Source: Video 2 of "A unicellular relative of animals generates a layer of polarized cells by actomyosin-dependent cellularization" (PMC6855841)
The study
The authors study cellularization, the division of one multinucleate cell (coenocyte) into individual cells, in the ichthyosporean Sphaeroforma arctica, a unicellular relative of animals. They use live and fixed imaging, transcriptomics and cytoskeletal inhibitors on synchronized cultures.

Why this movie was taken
It is part of the basic description of the coenocytic cycle in live, untreated cells. Four panels side by side each follow one coenocyte; neighbouring cells may enter the view. The images are greyscale without a fluorescent marker (they look like transmitted light, although the caption says epifluorescent microscopy). Cultures were grown in marine broth at 12°C. One frame every 15 min, played at 7 frames per second. The printed clock appears to be hours:minutes since the culture was diluted; it starts at 45:00 and ends at 11:45, so it seems to restart at 60 h (about 27 h in all). The scale bar is labelled 10 µm in the frames but 50 µm in the caption.

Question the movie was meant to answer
What visible changes does each coenocyte go through in this part of its cycle, when do they happen, and how similar is the timing between cells?

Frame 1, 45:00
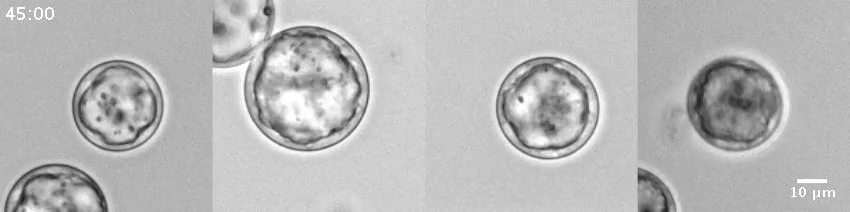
Each panel holds a single coenocyte of *Sphaeroforma arctica*: one walled cell in which many nuclei share the same cytoplasm. In other work on this species, the nuclei divide in near synchrony without cytokinesis while the cell enlarges, and they sit evenly spaced at the cortex. Plasma membrane then grows inward between them, dependent on actomyosin, and the resulting cells are eventually released (PMC13710129). Following four untreated cells tests which of these steps can be seen, and how closely separate cells keep the same timing.

At 45:00 all four are still undivided, as no internal boundary partitions any of them into cells. A smooth, round wall encloses each one, and inside it runs a wavy dark contour. This contour could be the inner edge of a cortical cytoplasmic layer, or plasma membrane drawn back from the wall; unlabelled optics cannot decide. The bright interior of the first three looks vacuole-like and is crossed in the largest by a grainy band that is likely cytoplasm. An earlier description of cells grown in this medium at 12°C reports no large vacuoles (PMC6013282), so the nature of the interior stays open. The dark granules may be lipid or other stores, and nuclei cannot be identified. The fourth looks denser, through either different contents or different focus. The cells already differ in size, so timing can be compared against volume.

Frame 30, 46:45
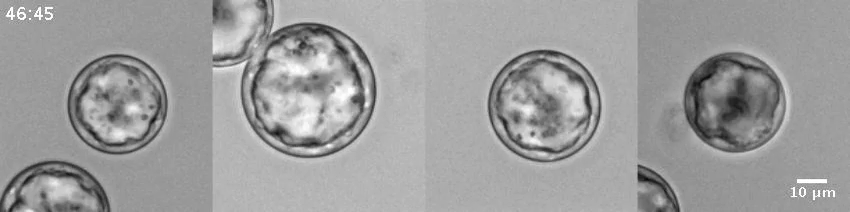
All four coenocytes are still growing, and none has begun to divide. Over 1 h 45 min each wall outline widens gradually, by about 8–9% in diameter in the first three cells and 6–7% in the fourth. If they stay spherical, that is roughly 25–30% more volume in the first three and about 20% in the fourth. The wall must be yielding or gaining material as it expands, probably driven by turgor and water uptake along with synthesis of new cytoplasm.

The wavy contour expands with the wall. Steady expansion fits poorly with a protoplast shrunken away from its wall, so I now favour the inner edge of cortical cytoplasm. Small bright bodies within this rim in the largest cell could be nuclei or vesicles.

Dark granules change position between successive frames while the largest cell's central band persists, so the contents are mobile around a lasting cytoplasmic bridge. No internal boundary divides any cell.

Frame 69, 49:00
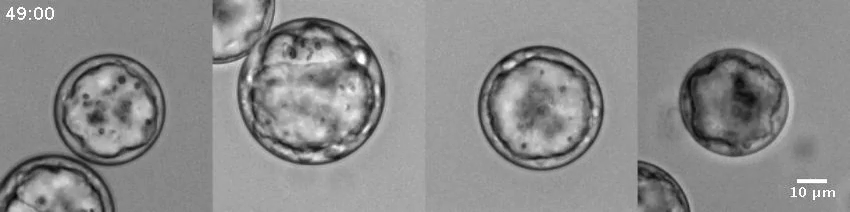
All four coenocytes are still enlarging without dividing. Over 2 h 15 min the first three widen by roughly another 9–12% and the fourth by about 8%, which for spheres means about 25–40% more volume each. Growth is gradual, with no sudden swelling, as expected if the wall keeps yielding to turgor while the contents expand. The fourth still grows a little more slowly than the others. The first cell has grown almost into contact with its neighbour.

In the largest coenocyte, a thin, sharp line becomes clear across the interior above the grainy band and persists to 49:00. It probably marks a cytoplasmic sheet or membrane between two clear, vacuole-like compartments. A single off-centre line with no matching ingrowths around the cortex is not convincing cleavage.

Bright bodies now bead the rim of this cell and, less strongly, the third, consistent with a cortex populated by nuclei or vesicles. The first cell's granules keep regrouping, so its contents remain mobile.

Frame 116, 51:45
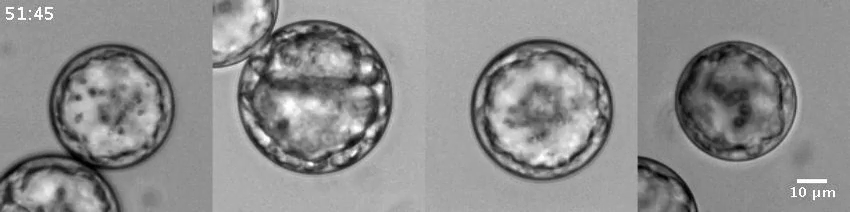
The largest coenocyte is nearing the end of its growth while the other three keep enlarging. Over 2 h 45 min it widens by only about 5%, or 15% more volume for a sphere, at roughly half its earlier hourly rate, against about 12% in diameter and 40% in volume for the others. As it slows, its bright interior begins to dim, losing about 14% of its brightness relative to the medium by 51:45, while the other three keep theirs. In other work, coenocytic growth precedes cellularization (PMC13710129), so this cell may be the furthest advanced, though nothing here shows that division has begun. The fourth no longer lags in growth rate.

In the largest cell, the thin line is replaced by 49:45 with a thicker, dark band that spans the interior and persists. This supports a cytoplasmic sheet between two clear compartments, now thicker or seen more edge-on. It remains single while the cortex is undivided, so I still doubt that it is cleavage.

The cortex of the largest and third cells looks more densely beaded, perhaps with nuclei or vesicles, and the first cell's inner contour is more finely scalloped. Granules keep moving in all four.

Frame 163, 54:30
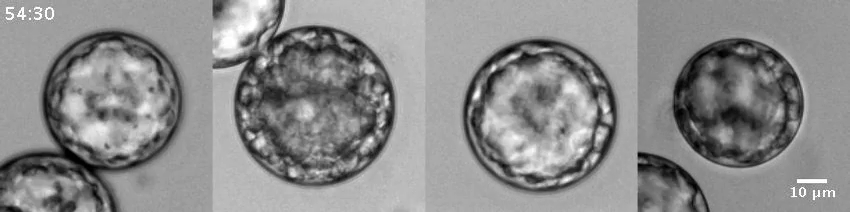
The largest coenocyte is reorganising its contents while its growth stays slow. It widens only about 4% in 2 h 45 min, against roughly 10% in the first cell and 7% in the third and fourth. Its interior keeps darkening, by about a quarter over this interval, and becomes grainier, most visibly from about 53:00 as its cortex thickens into a bead-like layer. Probably cytoplasm with many small vesicles is accumulating, either by spreading inward or by thickening the cortex above and below focus. The dark band grows less distinct in this grain but still separates two paler areas at 54:30. It has neither multiplied nor deepened, so it remains a poor candidate for cleavage.

The cortex of the third and fourth cells now shows bright units separated by short dark radial lines, clearest along one side. These are probably cytoplasm between vesicles or nuclei. Membrane ingrowth is less likely, because in other work it crosses the cell within about 40 min once it starts (PMC13710129), and these lines stay short. The first cell keeps a clear, bright interior and the fastest growth, so the four are not in step, and the largest still appears furthest along.

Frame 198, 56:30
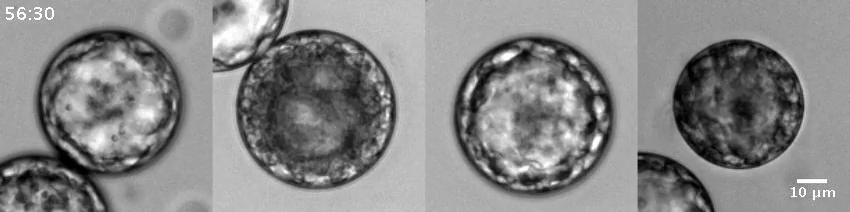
The largest and the smallest coenocytes have now stopped growing, while the first and third each widen by about another 4%, or 12% in volume for spheres. In the largest cell the interior keeps darkening, fastest from 55:00 to 56:00. Its coarse beads and scalloped inner contour give way to a finer-grained, less sharply bounded cortex.

The fourth cell, now the smallest, follows: its bright patches fade after 55:30, hours after the largest began to dim, and by 56:30 it is dark and mottled throughout. It stops at little more than half the volume of the largest, so no single volume threshold explains the transition. In other work, the nuclear cycles of this species run on a timer independent of cell size (PMC6013282), while the timing of cellularization follows nuclear content relative to cytoplasm (PMC13710129). Either would let cells of different size stop at different volumes.

Darkening probably reflects more light-scattering surfaces, such as vesicles or cytoskeleton-rich cytoplasm gathering in the cortex. Membrane ingrowth itself takes only about 40 min in other work (PMC13710129), too quick to account for a change spread over hours, and no closed cells are resolved. The first and third keep fairly clear interiors; the third's radial cortical lines persist without extending inward.

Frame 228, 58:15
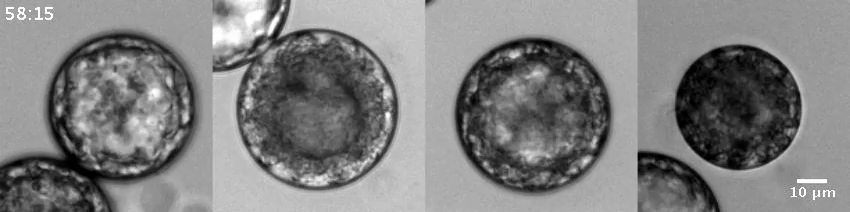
The third coenocyte has now entered the transition already under way in the largest and smallest. It dims slowly from about 56:15 and fastest after 57:30. By 58:15 its interior has greyed and its coarse, radially lined cortex is finer and more mottled, a little over 1 h after the same change in the smallest cell. As it darkens its growth ends, and its outline shrinks by 2–3%. The smallest also shrinks about 4%, mostly by 57:15, while darkening further. If real rather than a focus change, this is roughly 7–12% of volume, perhaps water leaving the cell as turgor falls.

The largest cell holds its size, with a finely grained cortex around a dull interior, and its two pale areas are still separated by a dark band near 57:00.

The first cell stays fairly clear, dimming only slightly, and widens by no more than about 2%, so its growth is also slowing. Three cells thus share one sequence, offset by hours. The finer cortex more likely reflects reorganising cytoplasm than furrows, and no closed cells are resolved.

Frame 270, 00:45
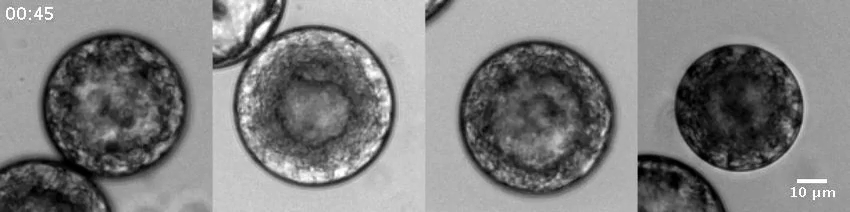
The first coenocyte now enters the transition, so all four have stopped growing and darkened. It is still fairly clear at 59:00. It greys fastest around 59:30–60:00, and by 00:45 (60:45 on the continuing count) its large bright patches are gone and its cortex is finer and mottled. Growth ends as it darkens, with a loss of about 3% in diameter, as in the third and smallest cells. The fastest darkening in the four spans about 4.5 h, so each cell keeps its own timing within a shared programme.

The largest cell, the earliest to change, holds its size while its pale central area narrows and its fine-grained layer occupies more of the radius. The outer rim also gradually brightens. This deepening has taken several hours, whereas membrane ingrowth lasts only about 40 min in other work (PMC13710129). Cytoplasm thickening inward around a shrinking central cavity is therefore the likelier main cause, with furrows perhaps joining late but unresolved here. The third cell's cortex also becomes finer and deeper, while the smallest stays dark and regains about 2% of its diameter. Closed cells are still not resolved.

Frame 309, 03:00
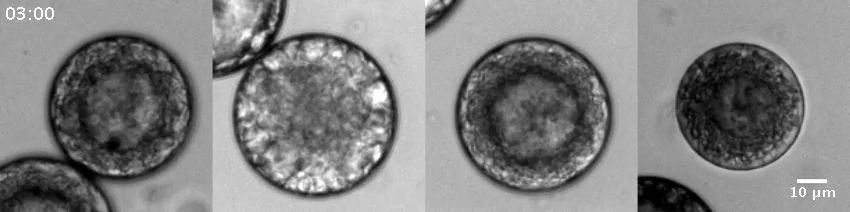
The largest coenocyte abruptly reorganises its whole interior at 01:30, the event the authors mark "Flip". In other work this is when the inward furrows have closed and the new cells of an epithelium-like layer rapidly detach from one another (PMC13710129). Until 01:15 a deep, fine-grained cortex surrounds a sharply edged central cavity. By 01:30 both the cavity edge and the layered cortex are gone and radial streaks remain. The wall narrows by only about 1%, so this is neither bursting nor release. By 02:15 rounded bright units line the wall between dark boundaries, and by 03:00 they are plumper and clearer: probably individual cells rounding up. The wall has widened about 3% from its narrowest by then, as if the brood were pressing outward. Furrow closure was probably completed shortly before the flip, within the already deep cortex, though its cell boundaries were never resolved.

The first and third coenocytes gradually form a dark-edged layer around a paler centre, as the largest did before its flip. The smallest becomes finer-grained and paler at its rim by 03:00. None of these three has flipped.

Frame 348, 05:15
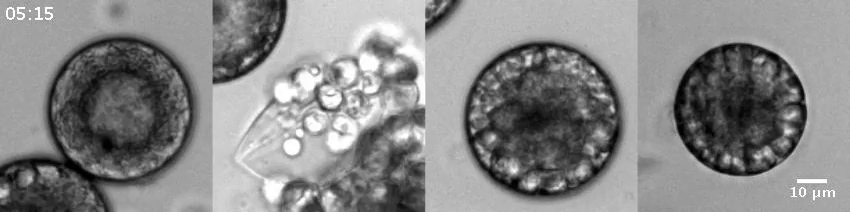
The largest coenocyte releases its daughter cells between 05:00 and 05:15, about 3.5–3.75 h after its flip. Separate round cells of unequal size now lie beside a creased, open, transparent envelope, probably the torn parental wall. This confirms that cellularization produced individual cells. The dark mass below may be still-clumped progeny or a displaced neighbour. Before rupture the coenocyte gradually widened about 6% from 03:00, or nearly 20% in volume for a sphere, while its peripheral units stayed packed against the wall. In other work each new cell builds its own wall between flip and release (PMC8963540), so growing, newly walled progeny or osmotic water uptake probably strained the parental wall, perhaps after enzymatic weakening.

The smallest coenocyte flips by 03:15, abruptly replacing its fine-grained cortex with radial units, which then become plumper. In the third, the cavity edge distorts at 04:00 and fine radial lines cross the layer; by 04:15 the cavity is gone, and rounded units line the wall by 04:30.

Flips thus follow the order of darkening, about 6.5 h after each cell's fastest darkening, supporting a shared programme with offset starts. The first coenocyte, last to darken, still has its layered cortex, now more sharply bounded.

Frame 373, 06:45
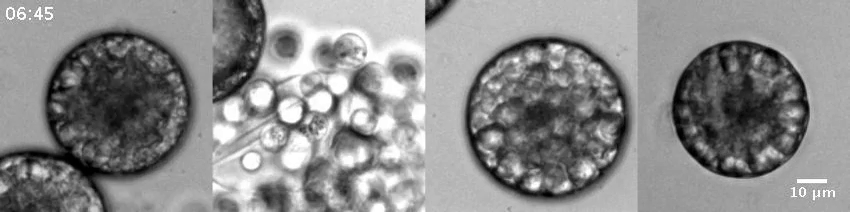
The first coenocyte flips at about 06:00, so all four have now made this transition. At 05:45 its layered cortex still surrounds a sharply bounded cavity. By 06:00 the cortex has broken up around a smaller, darker-edged remnant of the cavity, which is gone by 06:15. Rounded units then become clearer along the wall by 06:45. The wall narrows by 1–2% and recovers, as at the other flips, so the new cells are probably detaching from one another and rearranging into the cavity. Flips span about 4.5 h, the same as the spread of fastest darkening, and this cell too flips about 6.5 h after it. The coenocytes therefore start at different times but progress at similar rates.

The ruptured coenocyte's progeny loosen and disperse, several now lying beyond the thin remains of the wall. The dark mass resolves into separate round cells by 05:30, favouring clumped progeny over a displaced neighbour.

The third and smallest keep plump peripheral units and widen about 4%, resembling the largest before release. The smallest remains intact 3.5 h after flipping, so flip-to-release intervals are not identical.

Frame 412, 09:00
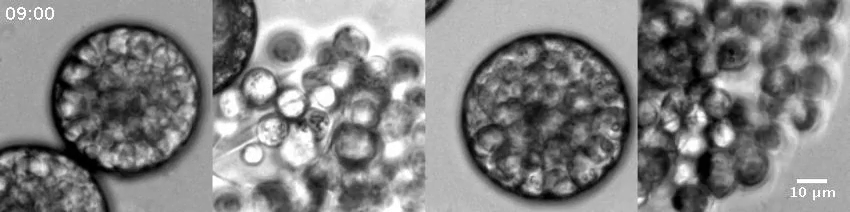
The smallest coenocyte releases its daughter cells between 08:30 and 08:45, about 5.25–5.5 h after its flip, compared with about 3.5–3.75 h for the largest. At 08:30 its wall is still whole and round. At 08:45 a dark, compact mass and several loose round cells surround a slack, transparent, folded sheet, probably the opened parental wall. By 09:00 dozens of separate round cells extend well beyond the former outline. Before rupture it widens another 3–4% with its peripheral units still packed against the wall. As in the largest cell, slow swelling followed by sudden opening suggests that pressure from the progeny strains a wall that is probably being weakened.

Release follows the order of flips, but its delay varies more than the earlier steps, so wall failure is probably timed less tightly than cell formation.

The third cell, about 4.75 h after flipping, stays intact and widens about 4–5%, with cell outlines now visible across its interior. The first also widens about 4% as its peripheral units plump up. The largest cell's progeny mostly stay beside the old wall, with little further dispersal.

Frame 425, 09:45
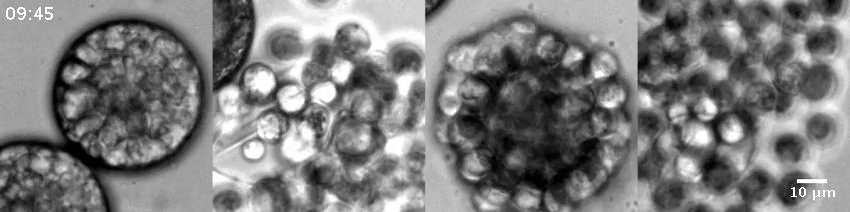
The third coenocyte opens between 09:30 and 09:45, about 5.25–5.5 h after its flip. Until 09:30 its smooth, thick-edged wall is still stretching very slowly, by under 1% in half an hour and about 11% since the flip, around tightly packed cells. One frame later that edge is gone, and plump, separate round cells occupy a lumpy outline about 15–20% wider. A thin contour still surrounds much of the group, so a slack or torn envelope probably retains the cells briefly. The jump fits packed progeny springing apart once a weakened wall fails, though whether growth, osmotic pressure or wall digestion sets the moment remains unknown.

Delays from flip to release are now about 3.5–3.75 h in the largest and 5.25–5.5 h in both the smallest and third, and release order still follows flip order. The first coenocyte, about 3.75 h after flipping, remains intact and widens about 1%.

The smallest cell's progeny spread further apart. A thin curved contour beside several of them is probably remaining parental wall.

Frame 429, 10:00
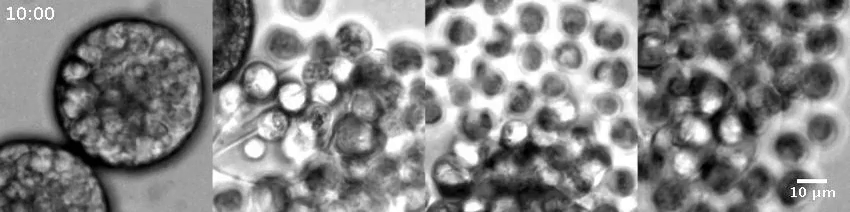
The third coenocyte's brood bursts out: within 15 min of its wall opening, the tight cluster of progeny becomes a spread of separate round cells with clear medium between them. Only part of the mass, on one side, is still clumped. No loose cells lay around it at 09:45, so most of these are probably its own progeny. The contour that surrounded the group can no longer be followed, which supports brief retention by a failing envelope. Opening and dispersal are therefore two steps, minutes apart.

The cells spread widely but keep rounded outlines, with no visible protrusions, so they were probably pushed apart by packing pressure and then settled, although 15 min sampling cannot exclude active movement. Their darker look may simply reflect a different focal plane.

The largest cell's progeny have stayed much closer to their old wall, so dispersal varies between coenocytes. The first coenocyte, about 4 h after its flip, remains intact and nearly the same size.

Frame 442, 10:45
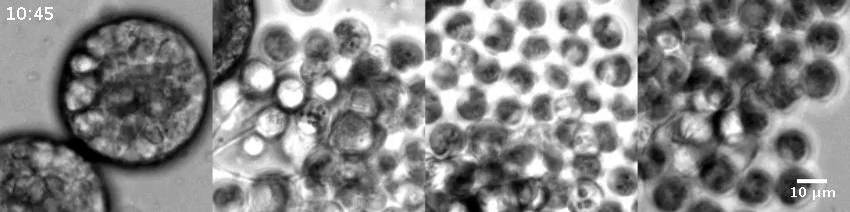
The third coenocyte's progeny keep separating, much more slowly than they burst out. The clump left at 10:00 loosens over the next 45 min, adding more distinct round cells around it, but a dense pile remains on one side. Cells that were already free shift only slightly and keep rounded outlines. A quick burst followed by slow loosening fits packing pressure that is soon spent, then cells sliding off the pile and settling. Nothing here requires active crawling, though 15 min sampling cannot exclude it.

Several of these cells now show dark, crescent-shaped contents around a pale notch within a round outline, probably cytoplasm pushed aside by a vacuole. Each would then be a complete small cell.

The first coenocyte remains intact 4.75 h after its flip, longer than the largest needed. Its packed cells shift, with a few clear units against one side and darker material centrally, but its diameter changes little. The other two broods barely move.

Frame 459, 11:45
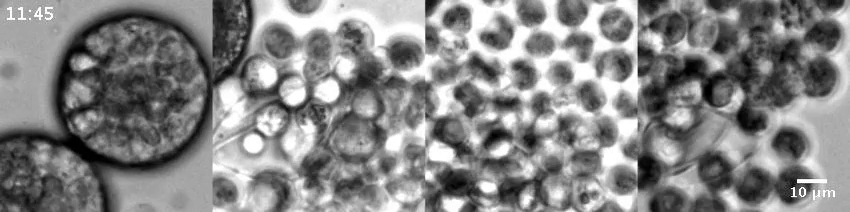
The first coenocyte still holds its finished-looking brood at 11:45, 5.75 h after its flip. That is longer than any of the other three waited. Its wall stays round, and it widens only slightly in this last hour. Since the flip it has widened by about 10%, as much as the others had before opening. Neither formation of the units nor this amount of swelling therefore opens the wall at once, and the rupture step remains the loosest in timing. In other work the new cells build their own walls during this wait (PMC8963540), which cannot be seen here. Its release is not captured.

The third coenocyte's progeny keep reshuffling where they lie piled up, mostly between 10:45 and 11:30, then hardly move by 11:45. Those already spread stay nearly in place, which fits passive settling.

As the smallest coenocyte's progeny shift, a creased, transparent sheet becomes clearer among them, supporting the thin contour as leftover parental wall. The largest cell's brood barely moves. No free cell visibly divides. One overlapped cell in that brood looks wider than some hours earlier, but its focus changes too, so the start of the next coenocytic cycle is not shown.

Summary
A *Sphaeroforma arctica* coenocyte grows as one walled, multinucleate cell, then divides its cytoplasm into many cells. Nuclei and membranes are unlabelled here, so membrane ingrowth is inferred. The four coenocytes enlarged from 45:00 without visible division, roughly two- to fourfold in volume if spherical. Growth ended as each interior darkened, between about 54:30 and 59:15. A fine-grained cortex then deepened over hours around a central cavity, probably as cytoplasm gathered there; in other work, membrane ingrowth fills only the last 40 min or so before flip (PMC13710129). At flip, this layer and cavity abruptly gave way to rounded units inside an intact wall, probably new cells detaching from one another. Flips came at 01:30, 03:15, 04:15 and 06:00 (61:30–66:00 on the continuing count). All four then widened by about 9–11%. Three walls opened, at 05:00–05:15, 08:30–08:45 and 09:30–09:45, freeing round daughter cells. These spread or loosened, probably passively, beside leftover wall in two cases. The first coenocyte still held its brood at 11:45.

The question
The movie answers this partly. Order and timing are clear: growth (45:00 to 54:30), darkening, a layered cortex around a cavity (first and third cells at 03:00), flip (largest cell by 03:00), packed cells (third at 09:00) and release (09:00, 11:45). All four cells kept this order through flip. Fastest darkening and flips each spread over about 4.5 h, with 6.5–6.75 h between them in every cell, so offset starts explain most of the variation. Other work likewise finds the duration of cellularization, about 9 h at 12°C by its own criteria, fairly invariant (PMC8963540). Flip to release was looser: about 3.5–3.75 h in the largest, 5.25–5.5 h in the smallest and third, and at least 5.75 h in the first. Nuclear cycles, the onset of ingrowth and membrane closure cannot be seen, and four cells are few.

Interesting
1. Growth stopped at different volumes: the smallest coenocyte stopped second, at little more than half the largest's volume. The ratio of nuclei to cytoplasm, which sets cellularization timing in other work (PMC13710129), may matter more than size. The difference is clear, the cause here a guess. Test: count labelled nuclei and track volume in many cells.

2. Three coenocytes lost about 3–5% of their diameter as they darkened, and all four narrowed 1–2% at flip before swelling. Water loss or actomyosin contraction could do this. Confidence is moderate for the size changes, because focus and edge contrast could mimic part of them, and low for the cause. Test: three-dimensional volume imaging, osmotic shifts and myosin inhibition.

3. Every coenocyte swelled after flip, by a similar 9–11%, yet three opened after different waits and one not at all. New cells build their own walls in this period (PMC8963540), so opening may need brood growth or pressure plus weakening of the parental wall. The swelling and variable delay are fairly certain; the mechanism is speculative. The unopened first coenocyte touches a neighbour, which may or may not matter. Test: follow isolated and touching cells, alter osmolarity, and inhibit candidate wall-digesting enzymes.

